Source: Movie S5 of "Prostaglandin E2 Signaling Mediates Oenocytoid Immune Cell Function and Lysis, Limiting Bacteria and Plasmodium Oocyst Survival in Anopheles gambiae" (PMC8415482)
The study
The authors examine prostaglandin E2 (PGE2) and a candidate PGE2 receptor in the immune cells (hemocytes) of the malaria mosquito Anopheles gambiae, using PGE2 treatment and RNAi silencing.

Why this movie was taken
It belongs to a set of four filming oenocytoids, one hemocyte type, from GFP-silenced or receptor-silenced mosquitoes, with either PBS or 2 µM PGE2 added. Here a live oenocytoid, perfused with hemolymph from an adult female given control GFP dsRNA (4 days after injection), receives the PBS control solution, without PGE2, on a slide under a coverslip. Single view, light microscopy, no fluorescent marker; colours are not reporters. The GFP dsRNA is a control and gives no fluorescence. Playback is accelerated; the printed clock runs from 00:00:00 to 00:10:24 (about 10 min). Scale bar 10 µm.

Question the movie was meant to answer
What, if anything, happens to the form and appearance of the oenocytoid during incubation in this solution?

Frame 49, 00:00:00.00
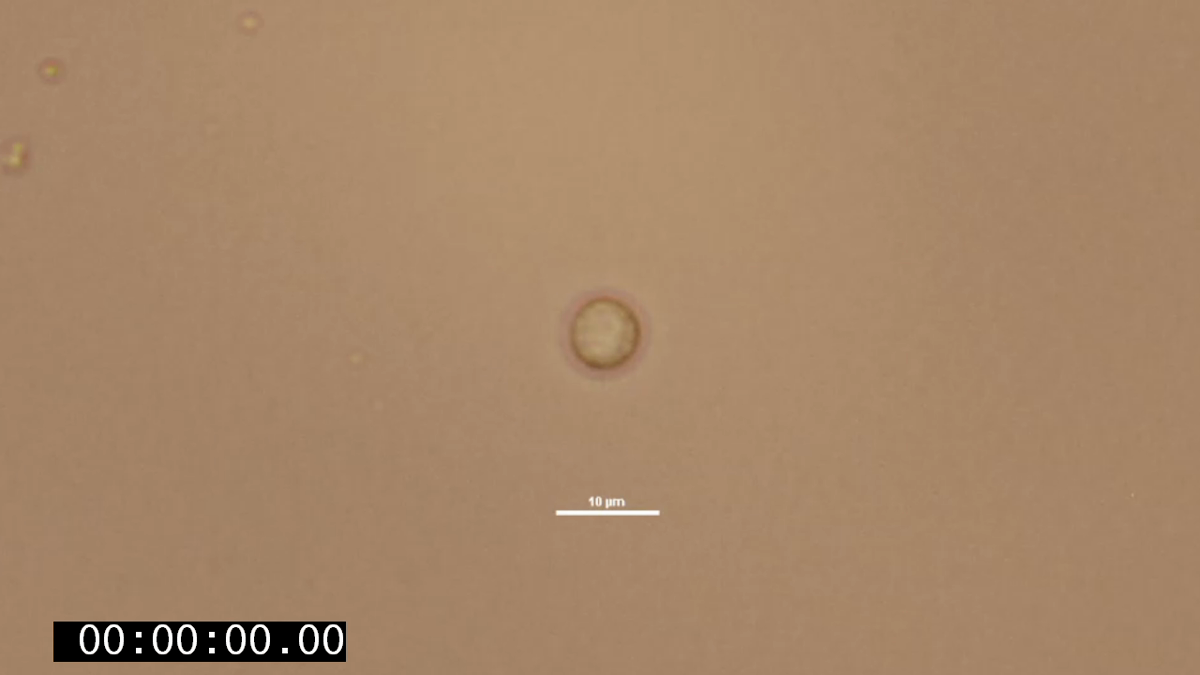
The oenocytoid is intact and resting at the start: a nearly spherical cell about 7 µm across, with a continuous, smooth edge and no blebs, protrusions or spreading on the glass. Its contents are only faintly mottled, and neither a nucleus nor granules can be picked out. Because the cell is unstained, contrast comes from its refraction and absorption of light, so a sharp boundary suggests, without proving, that the membrane still holds a cytoplasm denser than the medium.

In mosquitoes and other insects, oenocytoids are non-phagocytic, weakly adherent hemocytes that make prophenoloxidases, the inactive precursors of the enzymes that drive melanization. These proteins appear to lack a conventional secretion signal, and in other insects oenocytoids release them by rupturing. In the moth *Spodoptera exigua*, PGE2 acting through a receptor triggers that lysis.

The study asks whether a comparable receptor works in *Anopheles*. This cell supplies the baseline: GFP dsRNA has no mosquito target, so the candidate receptor should remain expressed, and PBS carries no added PGE2. Any change would therefore reflect handling, osmotic stress, confinement under the coverslip, or signals carried over in the hemolymph. If the cell stays whole, those conditions alone are not enough to make this oenocytoid rupture within ten minutes.

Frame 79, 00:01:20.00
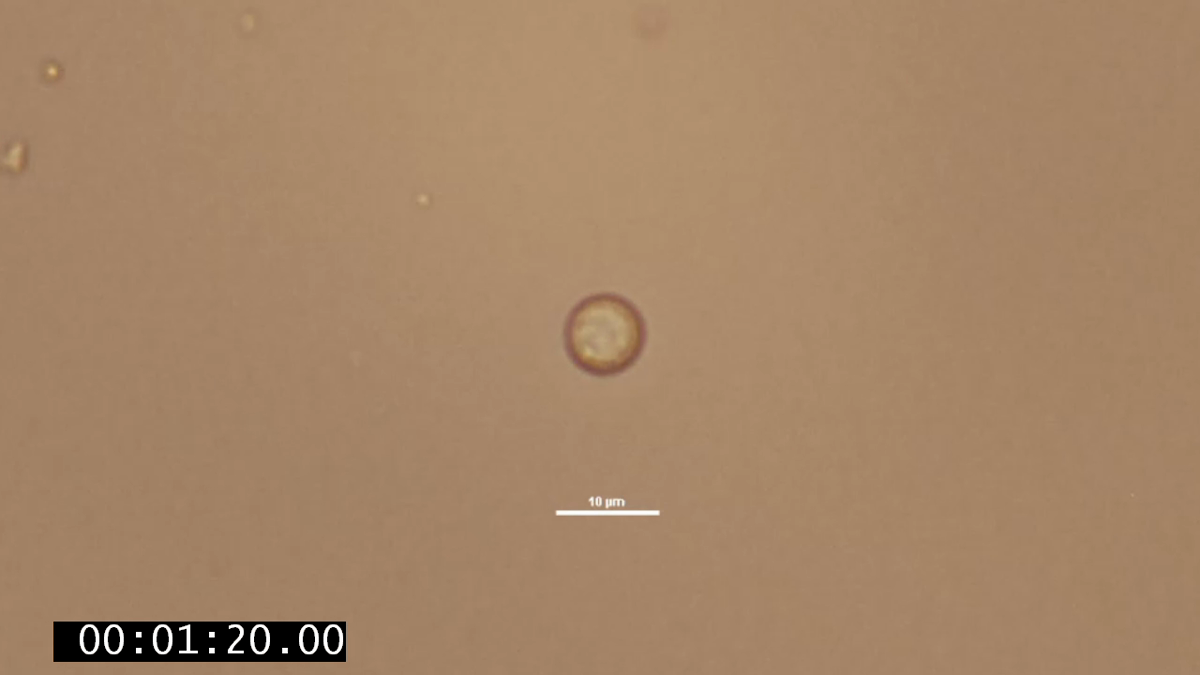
The oenocytoid stays whole through its first 80 seconds in PBS: it is still round, with an unbroken edge and no blebs, protrusions, spreading or expelled material. Its outline grows from about 7.4 to just over 8 µm within the first seconds, but shrinks back for a moment near 11 seconds before widening again, while debris nearby changes sharpness. A cell cannot gain and lose that much water in under three seconds, so this jump is a focus effect rather than swelling. From about 20 seconds onward the diameter holds, so water is not entering unchecked. At about 8 µm, the cell fits the lower end of the 8 to 15 µm given for *Anopheles* oenocytoids (PMC10799387).

The cytoplasm now looks more mottled, and one small bright inclusion near the edge stays within about ten degrees of its starting place around the rim. That argues against rolling or vigorous internal flow so far, though the inclusion's identity is unknown. The cell also stays put while a small free particle drifts past, probably because it has settled or is lightly held by the glass. Nothing so far suggests lysis.

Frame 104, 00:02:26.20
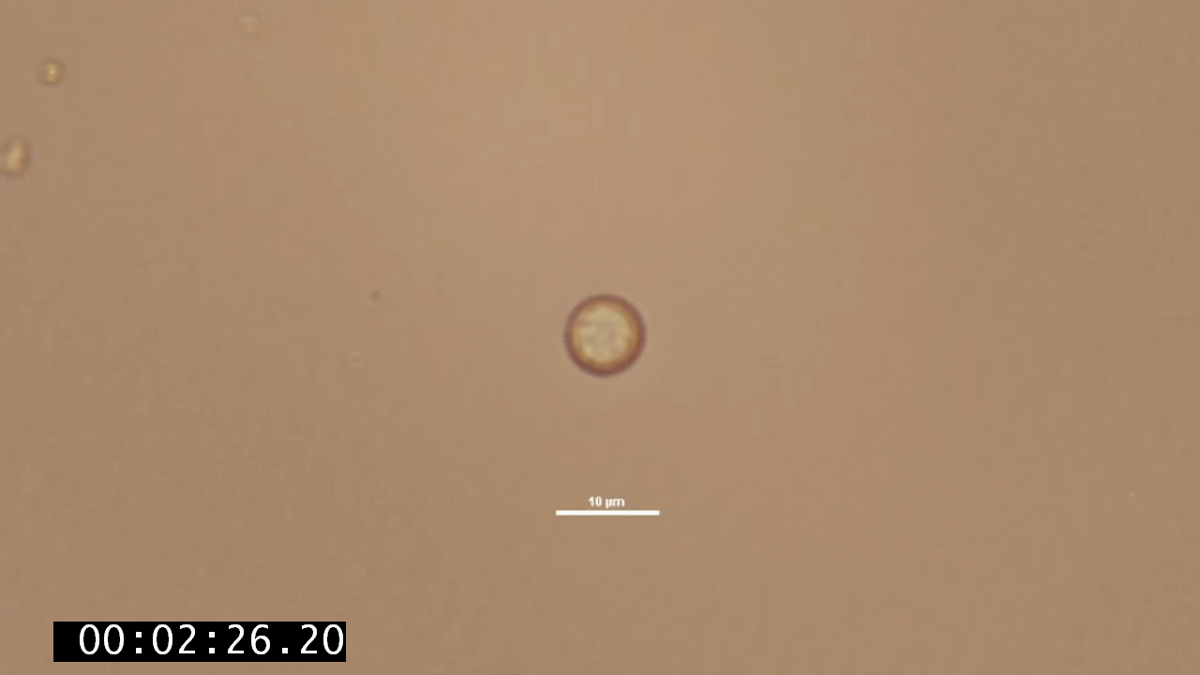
The oenocytoid holds its shape and volume through nearly two and a half minutes in PBS. It is still about 8 µm across and round, with the same thick, unbroken rim and no bleb or spreading. This steady diameter weakens the idea of osmotic swelling: the cell is either close to water balance with the mixture of hemolymph and PBS or is compensating for it.

A dark particle that leaves from one side of the cell near 1:55 is not material it has expelled. The particle had approached from the opposite side, and near 1:49 it crossed over or under the cell, briefly darkening part of it, before drifting away at roughly 1 µm/s. The cell neither follows it nor visibly holds on to it, which fits a settled, weakly responsive hemocyte, though one passing particle is no test of phagocytosis.

The cytoplasm stays mottled, and its overall pattern keeps nearly the same orientation. The bright inclusion near the edge stays in place but gradually blurs as the nearby debris also softens, so it has probably gone out of focus rather than been lost. There is still no sign of lysis.

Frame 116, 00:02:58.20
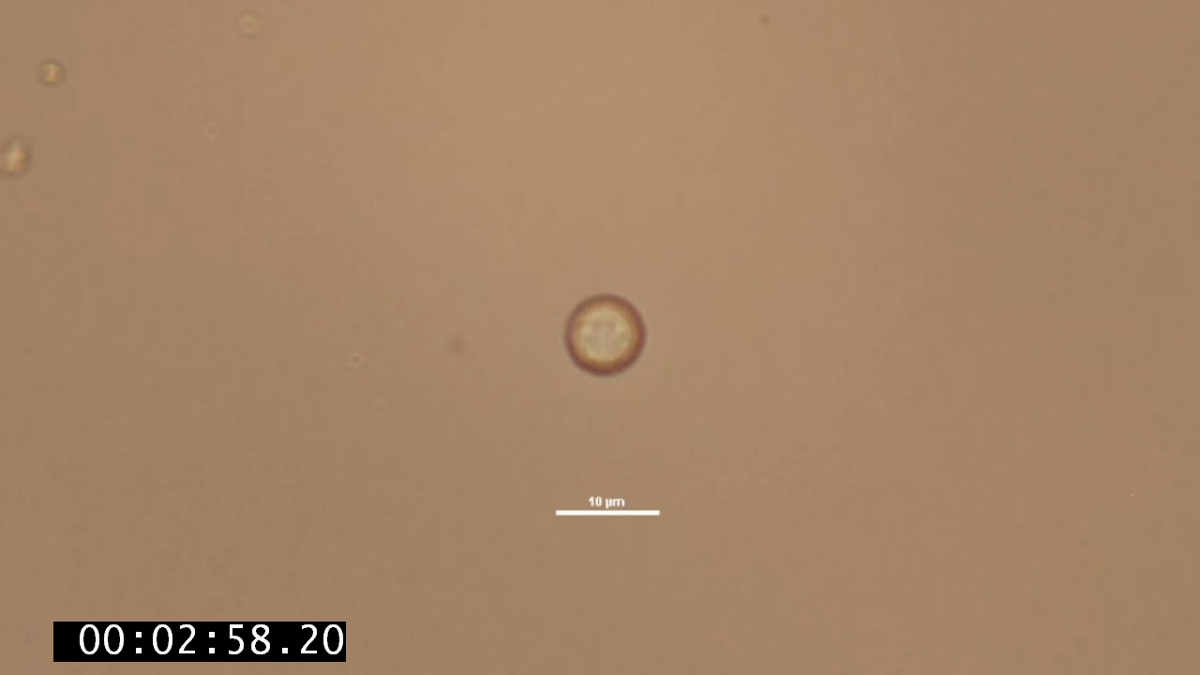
The oenocytoid does not visibly change during this half minute. It remains round, about 8 µm across and fixed in place, with no bleb, gap in the rim or expelled material. A large breach in the membrane would probably let soluble protein escape and make the cell look paler against the medium. Its rim and interior instead keep their contrast, so it is probably still holding its cytoplasm, although a small leak would not show here. The pale patches inside shift only subtly, too little to separate organelle movement from focus.

A tiny free particle wanders back and forth beside the cell, ending closer but still roughly 10 µm from its edge. These reversals suggest Brownian motion with weak drift rather than strong flow, and give no evidence that the cell attracts it. At nearly three minutes, PBS and handling have not triggered visible lysis.

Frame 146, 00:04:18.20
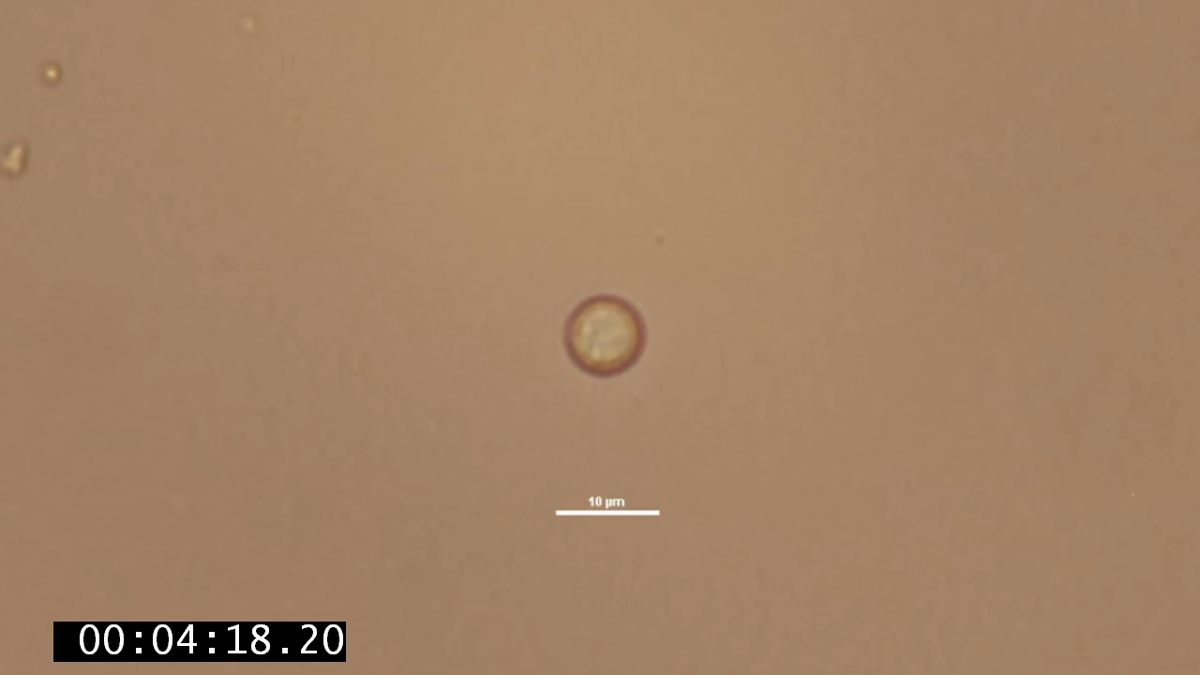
The oenocytoid stays intact and quiescent past four minutes in PBS, still round, about 8 µm across and fixed in place, with no bleb or break in its rim. Its volume has now held for about three minutes, so any remaining imbalance of water across the membrane must be small or compensated.

The cytoplasm looks more finely mottled, but this begins as the stationary debris sharpens, so a focus shift probably accounts for it. The mottled pattern then wobbles by about ten degrees one way and back, with no net turn, vacuole growth or clearing; organelles jostling or slight rocking of the cell could both do this.

The particle that had wandered nearer drifts off to about 25 µm by 3:49, so the cell did not capture it. Another speck now lies roughly 7 µm from the edge, but it came in from more than 30 µm away and approached over about 80 seconds, so it was not expelled. Lysis remains absent under these control conditions.

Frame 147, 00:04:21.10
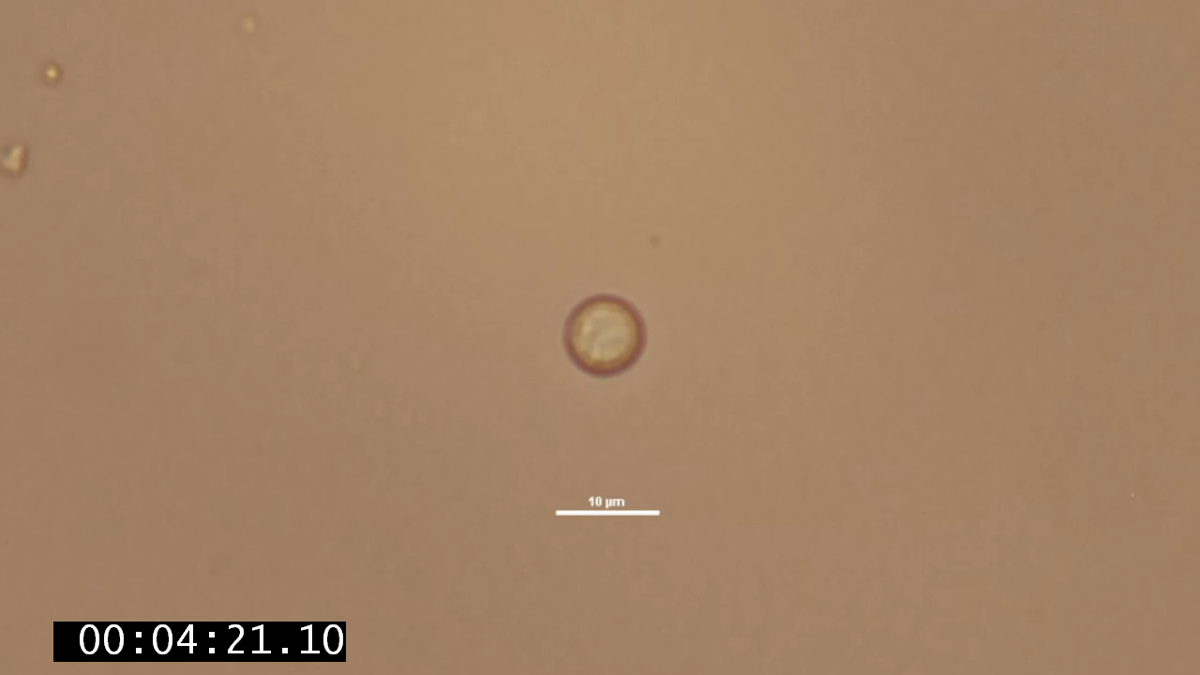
The oenocytoid does not visibly change over these roughly three seconds: it remains round, about 8 µm across and in the same place, with an unbroken rim and no bleb or expelled material. So short an interval adds little about slow volume regulation, but it does show that no abrupt rupture has occurred.

The pale patches in the cytoplasm blur and rearrange slightly. Small organelle movements could do this, but the change is too slight to separate from focus or image noise. The nearby speck shifts only about 0.5 µm and stays roughly 6 µm from the cell edge, as expected for a free particle jostled by Brownian motion or weak drift. Nothing links it to the cell, and the barely visible texture in the surrounding fluid is too faint to read as released cytoplasm.

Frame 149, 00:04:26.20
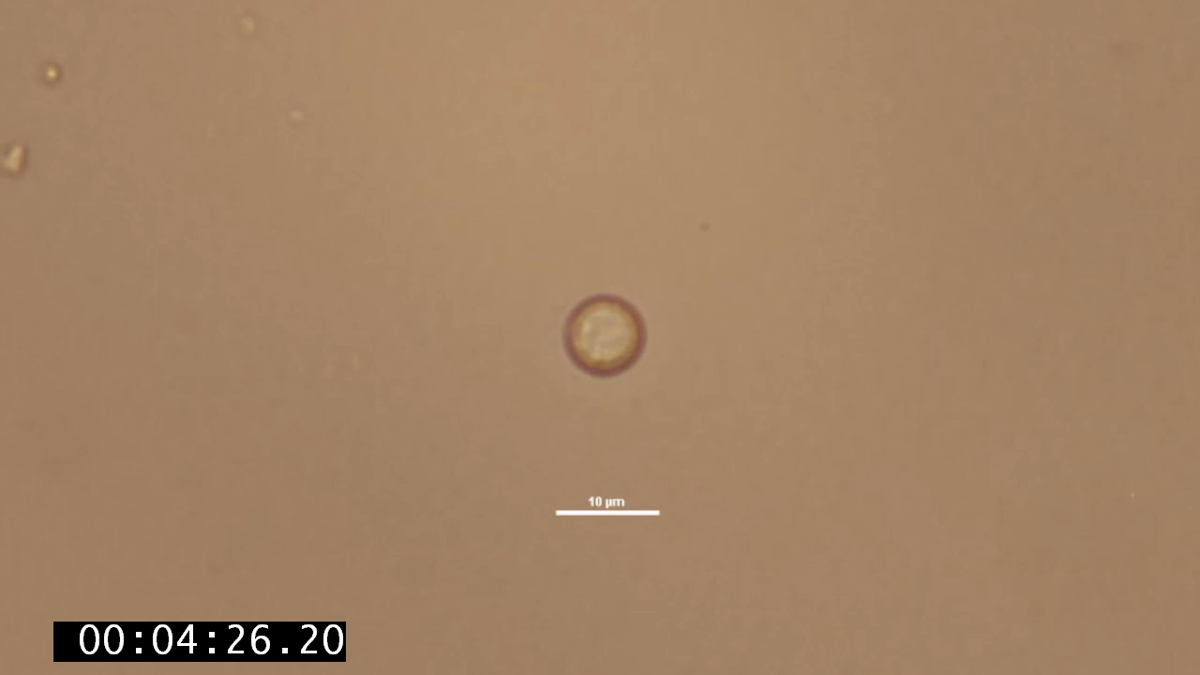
The oenocytoid does not visibly change over these five seconds: it stays round, about 8 µm across, with an unbroken rim, no bleb and no loss of contrast that would suggest escaping cytoplasm. The pale mottling inside keeps its general pattern, with differences too slight to separate from focus.

The nearby speck moves about 5 µm away in two similar steps in nearly the same direction, ending roughly 10 µm from the cell edge. That favours slow fluid drift of about 1 µm/s, with Brownian jostling on top, over the mainly random motion I allowed earlier. The oenocytoid does not move with it, which supports its being settled or lightly held by the glass, and again it neither captures nor visibly reaches for the particle. A second, pale speck becomes visible more than 30 µm away, too far from the intact cell to suggest released material. The PBS baseline still shows no lysis.

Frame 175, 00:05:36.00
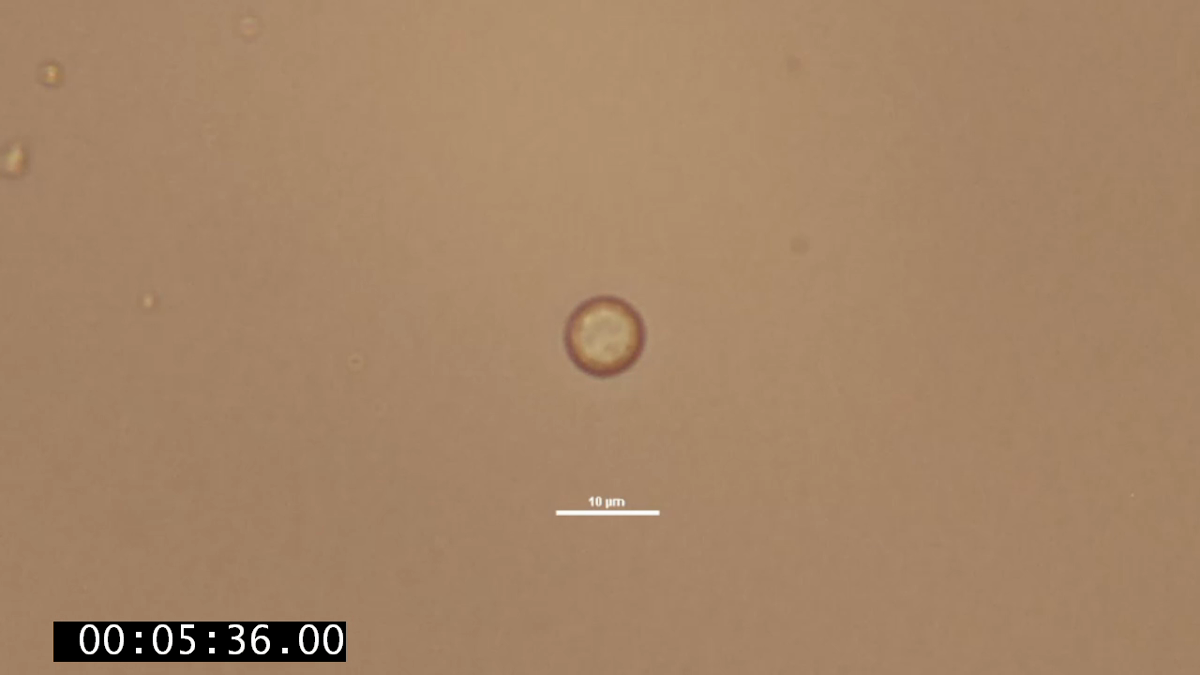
The oenocytoid remains intact beyond five and a half minutes in PBS, still round, about 8 µm across and fixed in place. Its rim is unbroken, with no bleb, spreading or local clearing, so its volume has now held steady for more than four minutes. Its contents, however, have begun to turn: a bright spot near the edge has moved about fifteen degrees around the rim, and the rest of the mottling turns by a similar amount in the same sense. Independent organelle jostling or focus would not shift the whole pattern together. Either the whole cell is slowly turning on a small point of contact or its cytoplasm is turning inside; a round outline cannot separate the two. No vacuole forms.

A tiny ring-like speck becomes clearer roughly 20 µm from the cell, but it was already faintly present and stays put while other debris softens. A focus change is the likeliest explanation, rather than release from the cell.

The dark particle, if followed correctly, wanders with reversals, while a pale one travels a different way. My earlier inference of steady drift at 1 µm/s therefore rested on too few steps; Brownian motion with weak drift fits better. Neither particle is captured, and lysis remains absent.

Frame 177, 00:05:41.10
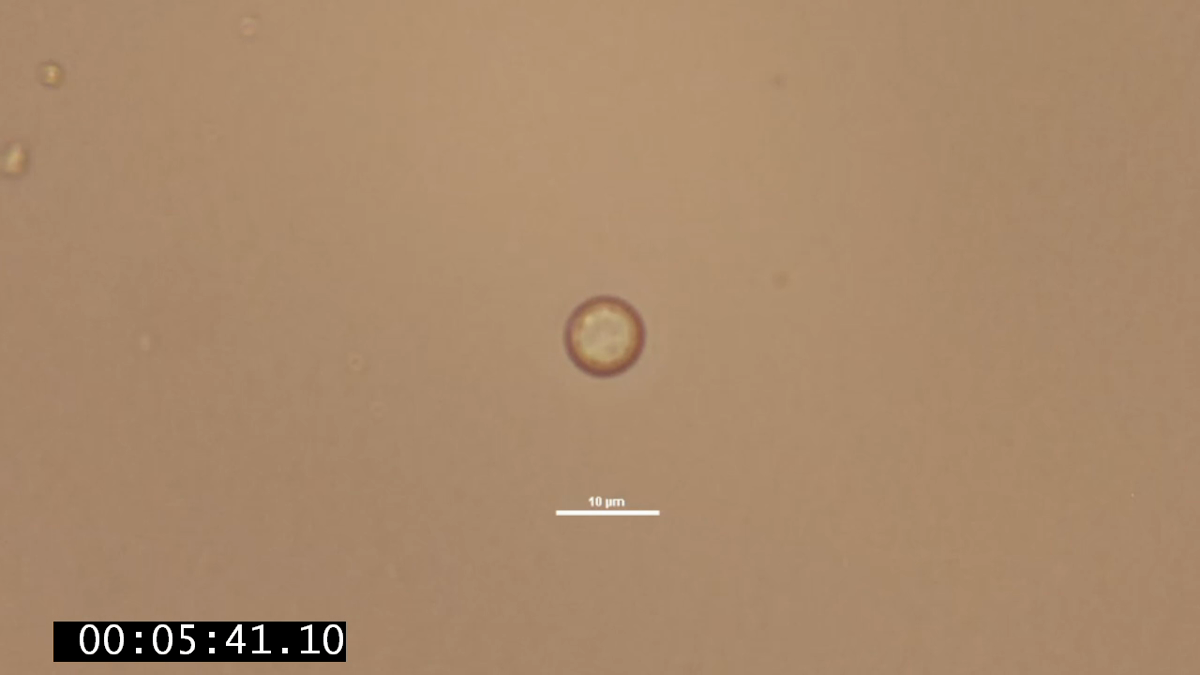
The oenocytoid does not visibly change over these five seconds: it stays round, about 8 µm across and fixed in place, with an unbroken rim and no bleb or clearing. A small bright spot stands out a little more near its edge, but the mottling elsewhere only blurs and shifts slightly, so neither organelle movement nor a change of focus can be singled out.

Three free particles on different sides of the cell have all shifted the same general way, by roughly 2 to 4 µm and in uneven steps. This suggests a weak shared current of about 0.5 µm/s with Brownian jostling on top, and gives drift more weight than my last note did. One particle ends slightly nearer the cell, about 14 µm from its edge, but the shared direction argues against attraction. The oenocytoid itself does not drift, again consistent with light contact with the glass. Lysis remains absent in PBS.

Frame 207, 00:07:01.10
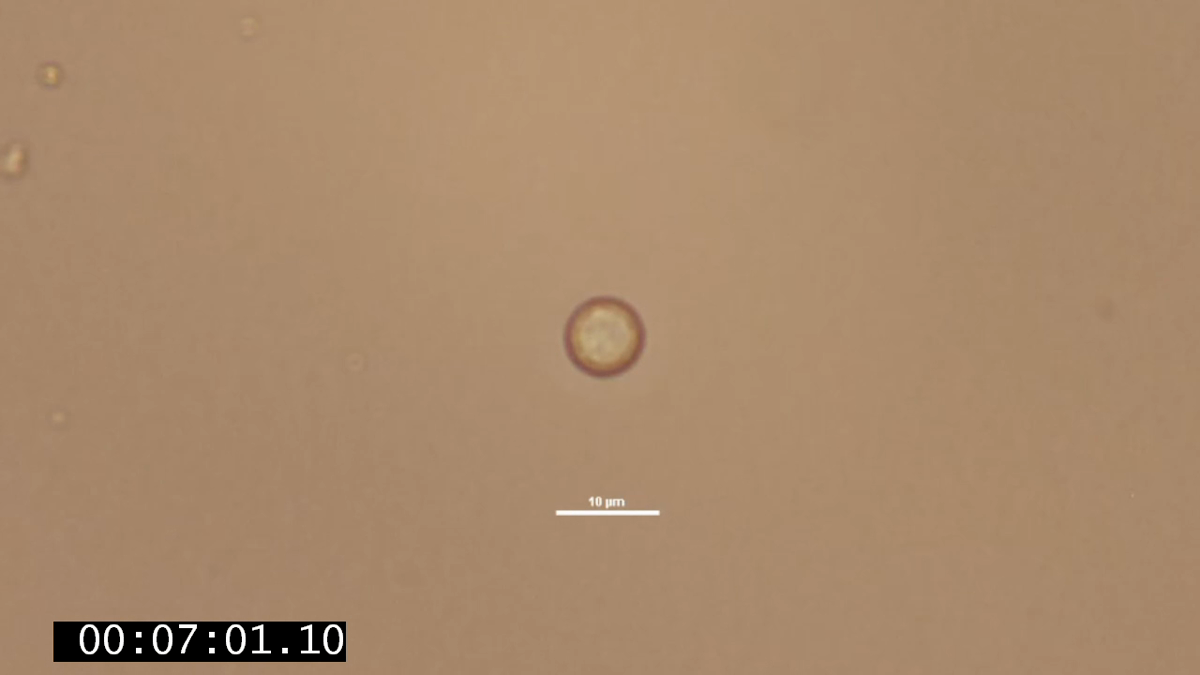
The oenocytoid slowly turns its contents over these 80 seconds while staying intact past seven minutes in PBS, still round, about 8 µm across and fixed in place. The bright spot near the edge moves roughly 30 degrees around the rim, and both the deeper and the more peripheral mottling turn the same way, fastest before about 6:20. Because much of the pattern turns together, rolling of the whole cell on a small contact, or a swirl of the whole cytoplasm, fits better than organelles jostling independently. Weak drag from the drifting fluid or Brownian rotation could drive it; the movie does not show which.

The cell's volume has held for more than five and a half minutes, so slow osmotic swelling toward rupture looks increasingly unlikely. The rim briefly looks softer and paler near 6:08, but the stationary debris changes sharpness with it, so focus explains this better than leakage.

Two dark specks come within roughly 4 to 6 µm of the cell near 6:08 and could be mistaken for shed material. They came in from farther away and are carried past by weak drift. The oenocytoid sends out no process and captures neither, as expected of a non-phagocytic hemocyte. Lysis remains absent.

